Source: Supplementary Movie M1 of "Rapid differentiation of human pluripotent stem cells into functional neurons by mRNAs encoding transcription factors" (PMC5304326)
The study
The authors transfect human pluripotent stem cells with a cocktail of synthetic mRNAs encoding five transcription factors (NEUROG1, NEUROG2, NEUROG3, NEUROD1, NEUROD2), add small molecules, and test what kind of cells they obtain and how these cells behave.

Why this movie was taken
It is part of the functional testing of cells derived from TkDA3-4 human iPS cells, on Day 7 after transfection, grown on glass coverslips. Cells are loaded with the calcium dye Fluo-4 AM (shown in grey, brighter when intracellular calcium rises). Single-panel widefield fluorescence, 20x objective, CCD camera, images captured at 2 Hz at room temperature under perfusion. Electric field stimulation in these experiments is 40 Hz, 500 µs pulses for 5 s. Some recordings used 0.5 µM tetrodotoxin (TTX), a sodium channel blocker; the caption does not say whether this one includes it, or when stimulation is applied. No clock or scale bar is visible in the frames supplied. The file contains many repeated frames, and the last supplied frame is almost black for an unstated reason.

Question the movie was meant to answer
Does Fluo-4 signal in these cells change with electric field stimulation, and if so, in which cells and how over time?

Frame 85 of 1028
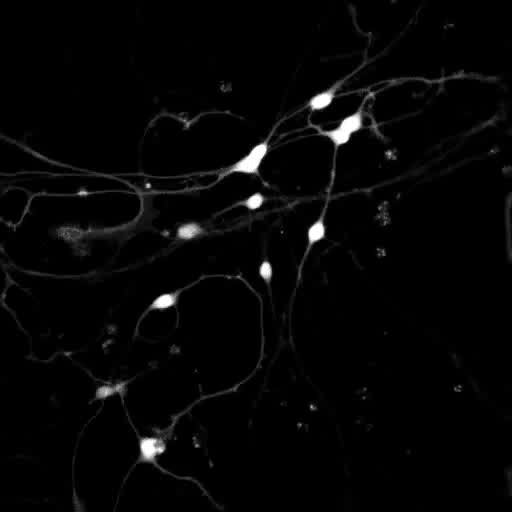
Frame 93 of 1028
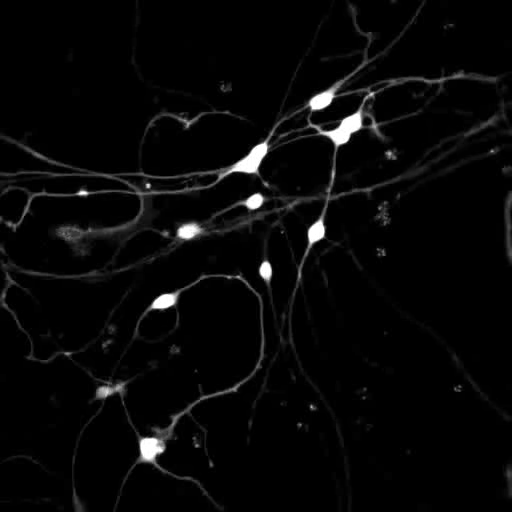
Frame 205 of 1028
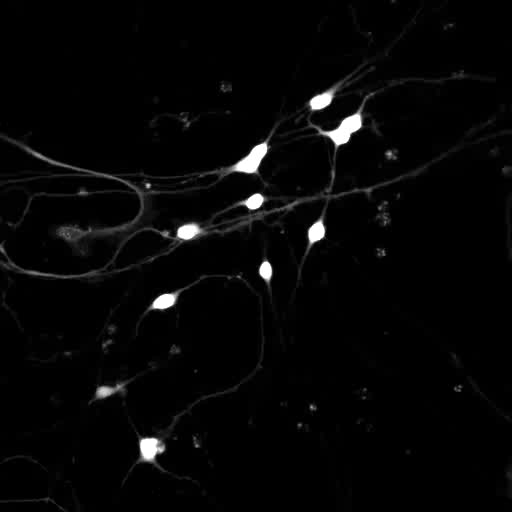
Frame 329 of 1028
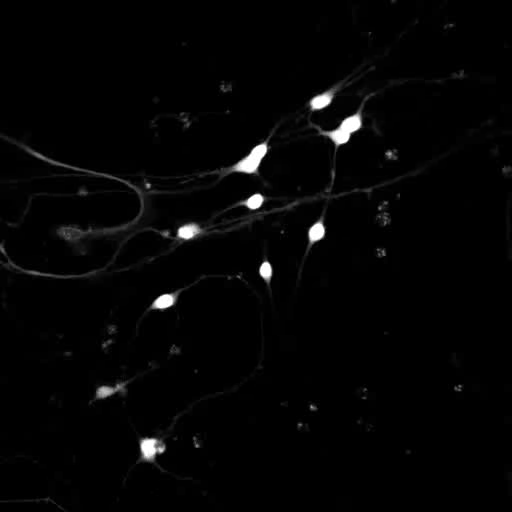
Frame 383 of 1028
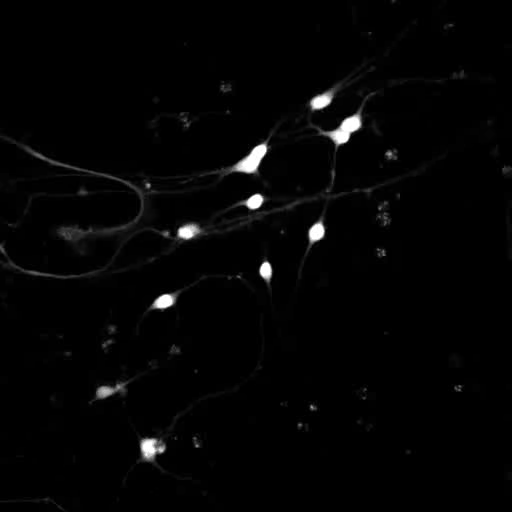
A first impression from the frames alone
Dim looping-process cell shows a two- to threefold larger second response. Seen: the cell rises promptly but modestly in the first response. In the second, its bend, sheet and body become very bright while several neighbours weaken, and it clears slowly both times. Known: residual calcium, store refilling, calcium-induced release and calcium-current facilitation can enlarge a repeated response. Inference: the first train may have primed the cell by loading its stores or shifting its threshold. Changed field coupling or growing membrane leak are alternatives. Its partial recovery argues against outright lysis.

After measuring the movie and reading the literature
One neurite's end responds threefold more on repeat
In one of the processes in this field of lab-made human neurons, the far end answered a second electrical train with about three times more calcium signal than the first, because its signal stopped rising after about a second the first time but not the second; the cause is untested.

No cause can be shown here: the clip has two pulse trains, no voltage, no drug, no viability dye and no pulse record, and the paper has no other movie.

The first reader's observation holds for the one process described. Two responses start at frames 85 and 599, about 64 seconds apart if the repeating grey-level steps are the stated 2 Hz frames. Above its own baseline the looping process rises 29 grey levels in the first train and 86 in the second, a 2.9-fold gain, hardly saturated and without drift. Elsewhere 1 of 175 measurable segments gains more than 1.5-fold and 41 drop below two thirds, so shared brightness cannot explain it. One further cell, at lower left, also gains, partly saturated or very dim.

The gain builds up within the train. The first sampled jump is alike, 21 and 28 levels; the first train then adds little after one second, the second goes on to its end. A check along the process changes the reading. This early plateau belongs to the bend and everything beyond it. The thick shaft feeding it kept rising throughout the first train, though less than in the second. So the axon did not simply stop firing. Either spikes reached the distal end poorly, or each admitted less calcium there. Slow later clearance (28 seconds to half) argues that influx there had largely stopped.

Changed spike following or conduction is my leading inference, about 50%. Immature excitability supports it: about half the Day 7 neurons fired a single spike to a 300-ms depolarization. Against it, early plateau does not predict gain across 187 segments (rho -0.03), and the lower-left cell gains without one. Channel inactivation, store release and altered field strength remain open. Leak is unlikely, since the second recovery is faster, but the arm ends above its first baseline. Whether the first train primed the second cannot be known from two trains. The shape suggests a large growth cone on an axon entering the field, not a whole cell; no marker tests this.

Fig. 5e plots one soma whose second peak is about 1.3 times its first, and Fig. 5f the reverse after wash; neither the passages read nor the supplement comments. Calcium limited by frequency following is known in pig neurites. What is left as new is one human process whose distal end alone behaves this way. It is real, of a known kind, and of modest interest. Repeated trains with voltage imaging and recorded pulse current would decide.

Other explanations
1. Calcium-channel inactivation in train 1, or facilitation in train 2, in the distal end (about 18%). For: explains a plateau restricted to the end while the shaft goes on. Against: first step grows only 1.3-fold. Not separable without voltage.

2. Store loading or calcium-induced release, the reader's first idea (about 12%). For: slow clearance, continued rise. Against: the extra signal tracks the 5 s train and clears faster the second time. Needs thapsigargin or ryanodine; not run.

3. Changed field strength or coupling (about 12%). For: enlarged objects lie on the left, others go both ways. Against: weak position correlation (rho -0.20 with x, 0.26 with y; both nominally significant, segments not independent); left-side neurites beside the loop fell to 0.26-0.28 or stayed at 0.95. Needs pulse current; not available.

4. Leak or electroporation (about 4%). Against: rise stops at train end, second decay is faster. For: the end value of the distal arm stays above its first baseline (44 vs 17), so mild damage is not excluded. Needs a viability dye.

5. Residual calcium, display, saturation, drift (about 4%). Against: x2.9 after subtraction; roughly matched pixels elsewhere median 0.75; mask unsaturated; drift at most 0.4 px. The factor depends on an unknown display transform.

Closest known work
Nearest opened: PMC4583387 (passages). Calcium signals in cultured pig sensory neurites; peak limited by ability to follow stimulus frequency; the lack of further increase at 50-100 Hz is attributed to probable intermittent conduction failure. Same: neurite calcium size set by following. Differs: species, somatic stimulation; no gain between identical trains in the passages read.

PMC5304326 (source, passages and figures): same preparation; a ~1.3x second peak in one soma, unremarked in the passages read.

PMC13124058 (passages): rat hippocampus and model; electrode geometry and external potassium switch axons between faithful, intermittent and blocked firing; ~100 Hz, no calcium, no growth cone.

PMC10735322 (passages): response reliability of human iPSC networks at 0.1-0.2 Hz. PMC4547500 (passages): axon stretch, not a match. PMC4114788: seen in search only.

Left as new: one human process whose distal end, but not its shaft, plateaus early in train 1 and gains threefold in train 2.

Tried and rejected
Rejected: shared display gain (neighbours move oppositely), saturation of the loop mask, drift, residual baseline, a simple left-right gradient. Nonlinear grey scale argued against by roughly matched pixels (median 0.75; these include dim background).

Own first reading narrowed: that the whole process stopped following train 1 is contradicted by its shaft. A general rule 'early plateau predicts later gain' was tested and failed (rho -0.03).

Not usable: most somata (saturated), box loop262 (two crossing neurites), dF/F (display clipped near black).

